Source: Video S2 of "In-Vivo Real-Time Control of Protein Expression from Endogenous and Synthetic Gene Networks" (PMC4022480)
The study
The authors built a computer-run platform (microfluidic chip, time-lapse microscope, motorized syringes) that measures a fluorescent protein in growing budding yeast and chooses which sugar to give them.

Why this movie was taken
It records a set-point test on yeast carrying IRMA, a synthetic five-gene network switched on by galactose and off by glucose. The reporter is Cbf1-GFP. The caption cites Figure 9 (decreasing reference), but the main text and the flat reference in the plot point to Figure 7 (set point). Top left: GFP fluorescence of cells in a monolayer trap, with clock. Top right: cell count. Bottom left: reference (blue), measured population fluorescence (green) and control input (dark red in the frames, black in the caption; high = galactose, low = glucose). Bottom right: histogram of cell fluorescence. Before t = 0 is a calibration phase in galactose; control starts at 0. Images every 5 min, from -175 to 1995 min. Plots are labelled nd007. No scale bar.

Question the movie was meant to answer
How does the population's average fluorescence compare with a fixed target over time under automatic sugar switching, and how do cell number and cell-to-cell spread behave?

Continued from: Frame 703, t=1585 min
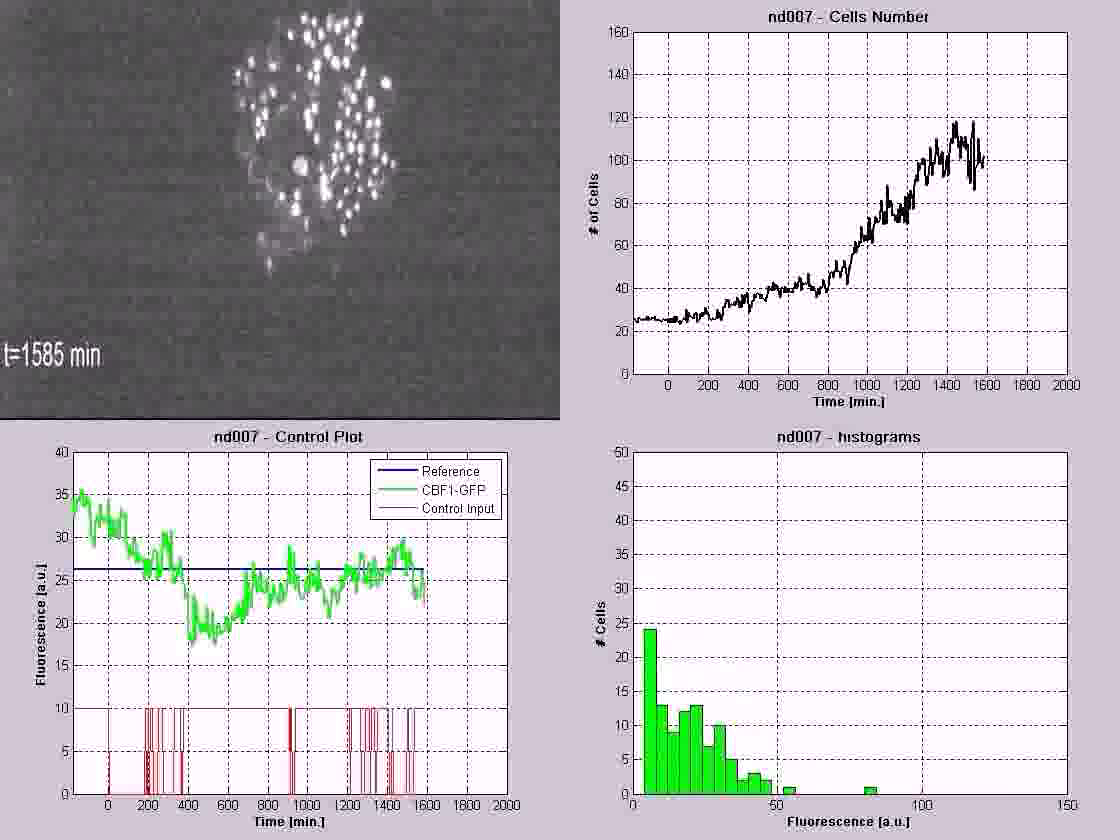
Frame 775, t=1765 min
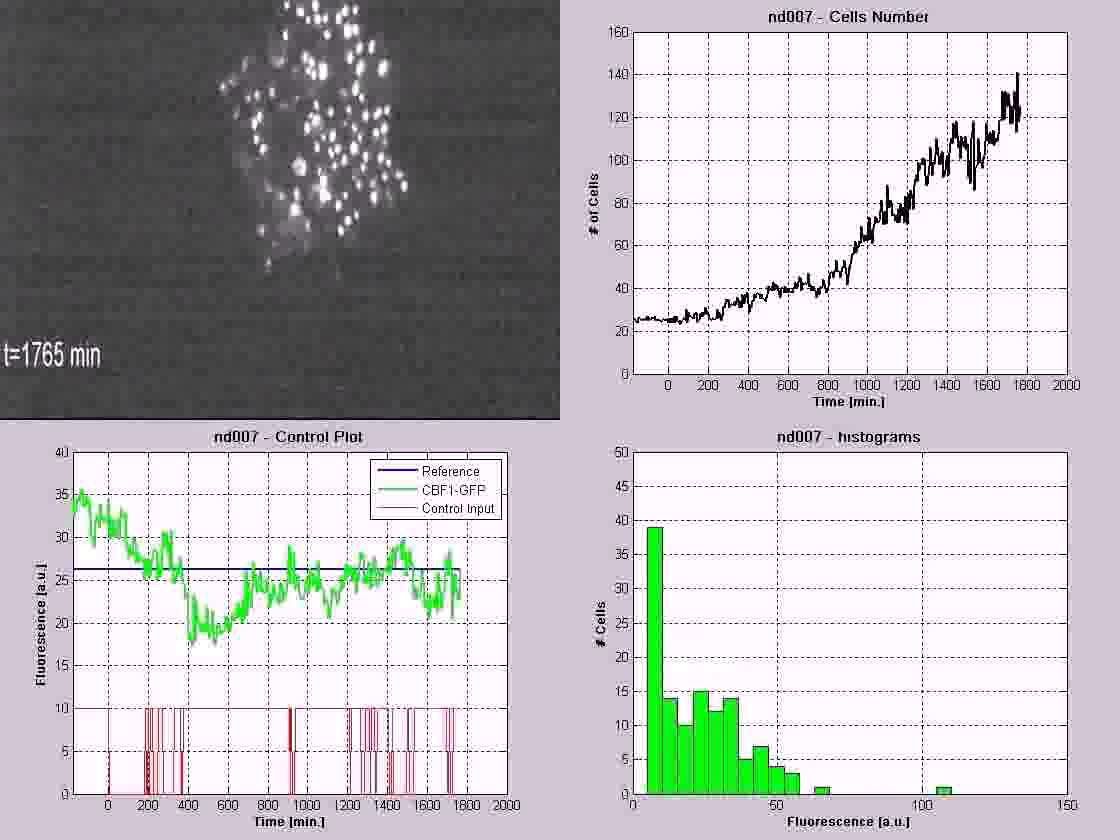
IRMA's output bottoms out and then recovers modestly, probably as the loop rebuilds after the earlier glucose periods. Mean Cbf1-GFP sank to about 21 near 1615 min and stayed mostly at 22 to 26 until roughly 1680 min, despite galactose since 1540 min. It then climbed to about 28, prompting brief glucose switches from about 1690 to 1735 min. The median object moved the same way, from about 18 to 16 and then to 19 or 20, and the upper quartile from 27 to 30-32. A shared recovery about 150 min after galactose returned fits slow, sequential rebuilding of Gal4, Swi5 and Cbf1.

The steep rise, the drop to about 21 and the rebound within some 50 min are too fast for this network. They follow the brightest object in the count: mostly below 75 units from 1600 to 1680 min, near 95 to 110 at the peak, lost again near 1720 min and then recovered. The large bright cell stays visible throughout, so changing detection exaggerates the swings.

The count has risen noisily from about 100 to 120-130 and the colony has reached the upper edge of the view, so growth continues and some cells may now escape the count. Objects above 40 units have roughly doubled since 1585 min, but the fraction below 10 units stays near a third. The mean, near 23 to 25, therefore still hides a wide spread, perhaps partly from dim daughters.

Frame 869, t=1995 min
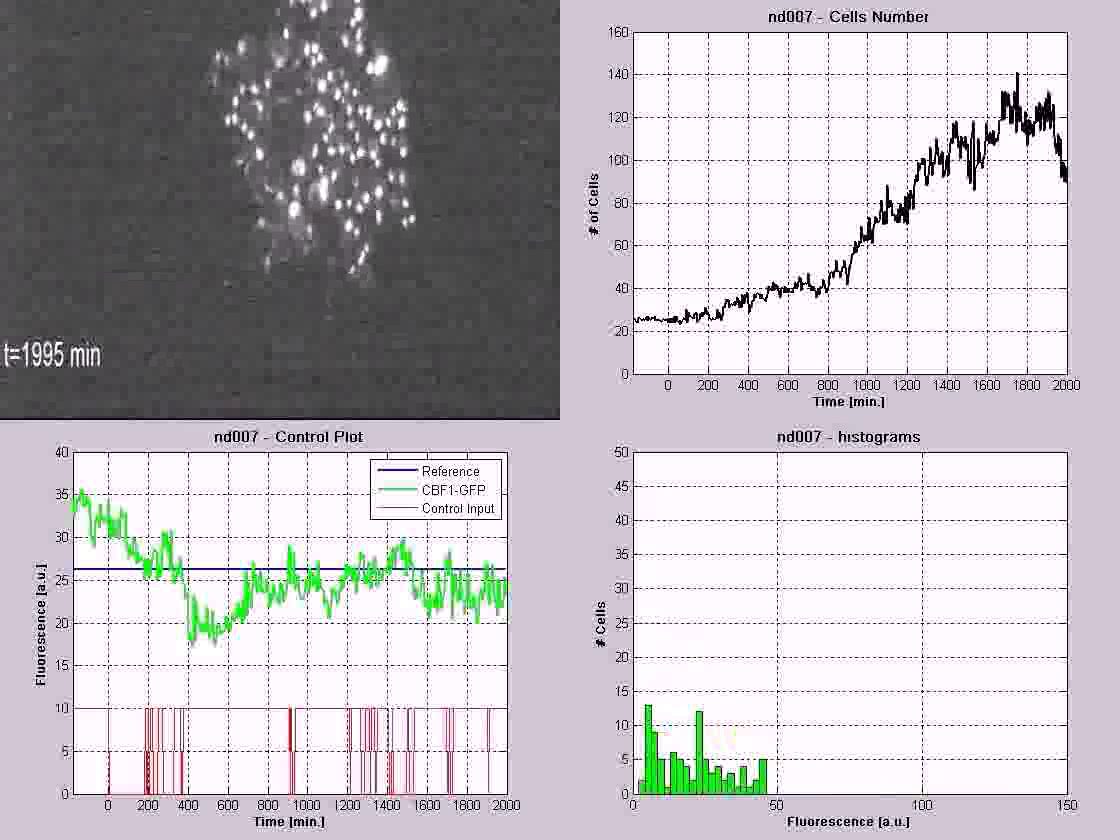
IRMA spends these last hours running slightly below target with galactose almost always on, so the controller has little left to add. Mean Cbf1-GFP mostly ranges from 21 to 26, dipping to about 20 near 1850 min and touching about 27 near 1900 min, which triggers one brief glucose pulse. The same sugar gave 29 to 36 during calibration. The shortfall is not just a few lost bright objects: the median object is at about 15 to 19 units, against about 22 to 29 then. Dilution and dim daughters probably still hold the average down, though the loop's activity per cell may also have fallen.

The count fluctuated around 115 to 130, then dropped to about 90 after 1930 min. The number of distinct bright spots in the colony did not fall with it, and no mass death is visible, so missed detections are likelier, though some cells have probably been pushed past the visible edge.

The cells remain as unequal as before. About a third still lie below 10 units, and objects near 75 to 90 were counted until just before the end; their absence from the last histogram, which stops near 47, is a counting lapse, since large bright cells remain visible. Switching sugar roughly regulates the average without making individuals alike.

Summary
IRMA is a loop of transcription factors in which galactose lets Gal4 drive Swi5, Swi5 drives Cbf1 through the HO promoter with a delay of about 100 min [PMC2784219], and glucose restores Gal80's block on Gal4. Cbf1-GFP therefore reports sugar changes late.

In calibration galactose, about 25 cells averaged 29 to 36 units. Glucose from 0 min brought the mean down slowly, to the target near 26 by about 180 min. Pulsed galactose then kept it at 25 to 31, before it dropped to about 18 by 420 min. Under nearly continuous galactose it reached target near 725 min, stayed mostly at 24 to 28 from about 1200 to 1450 min, peaked near 30 at 1485 min, and sank to about 21 by 1615 min. It then ran mostly at 21 to 26. The typical cell changed more smoothly: the median object fell from about 22-29 to 16 or 17 by 350 min, stayed at 15 to 18 until about 1100 min, reached about 20 by 1200 to 1500 min, and later varied between 15 and 20. The sharpest swings of the mean coincide with one or a few very bright cells flaring, or entering and leaving the count.

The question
The movie answers partly. Sugar switching brings mean Cbf1-GFP to the target region but does not hold it tightly: there is a long undershoot (400 to 700 min), the best tracking at about 1200 to 1500 min, and mostly low values afterwards. The undershoot is probably deepened by a bright object missing from the count. Counts rise from 25 (-175 min) to about 44 (655), 70 to 83 (1200) and 115 to 130 (after 1700); the final fall to 90 is probably missed detections. Cells never become uniform. About a quarter to a third of objects lie below 10 units nearly throughout, and the standard deviation stays at about 0.7 to 0.8 of the mean early and late. It narrows to about 0.5 from 400 to 660 min, mainly while the brightest cell is not counted, so no lasting narrowing is seen. With no uncontrolled population, the controller's benefit cannot be isolated.

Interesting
1. Late galactose does not restore the calibration level, in the mean or in the median (22-29 then, 15-20 late). Faster growth may dilute Cbf1-GFP, or loop activity per cell may have fallen; bleaching or segmentation could also contribute. Confidence in the shortfall is moderate to high, in its cause low. Test: track single cells in constant galactose, measuring growth and Swi5 and Gal4 levels, with a bleaching control.

2. Single cells suddenly light up across their whole body, around a darker interior, within 5 min (660, 715 and about 895 min), then fade over 20 to 60 min or stay bright. This is too fast for synthesis through HO, and could be nuclear Cbf1-GFP spreading in dying cells, or autofluorescence; a focus change is possible. Dim ring-like cells near 1575 min may be similar cells. Confidence in the events is moderate to high, in the cause low. Test: a nuclear marker, a viability dye and a GFP-free strain.

3. A very bright cell body stays in the colony's middle from about 200 min, and as one large cell without obvious division from 715 min to the end. It flickers in and out of the count, and the mean tends to follow, so one probably arrested or dying cell can mislead a controller that reads only the mean. Confidence in the coincidence is moderate; whether it is one cell before 715 min is uncertain. Test: bright-field tracking, and rerunning the control with a median instead of the mean. Some of the remaining spread could reflect HO's known mother-cell bias, since Ash1 represses HO in daughters [PMC7641740]; mother-daughter pedigrees would show this.

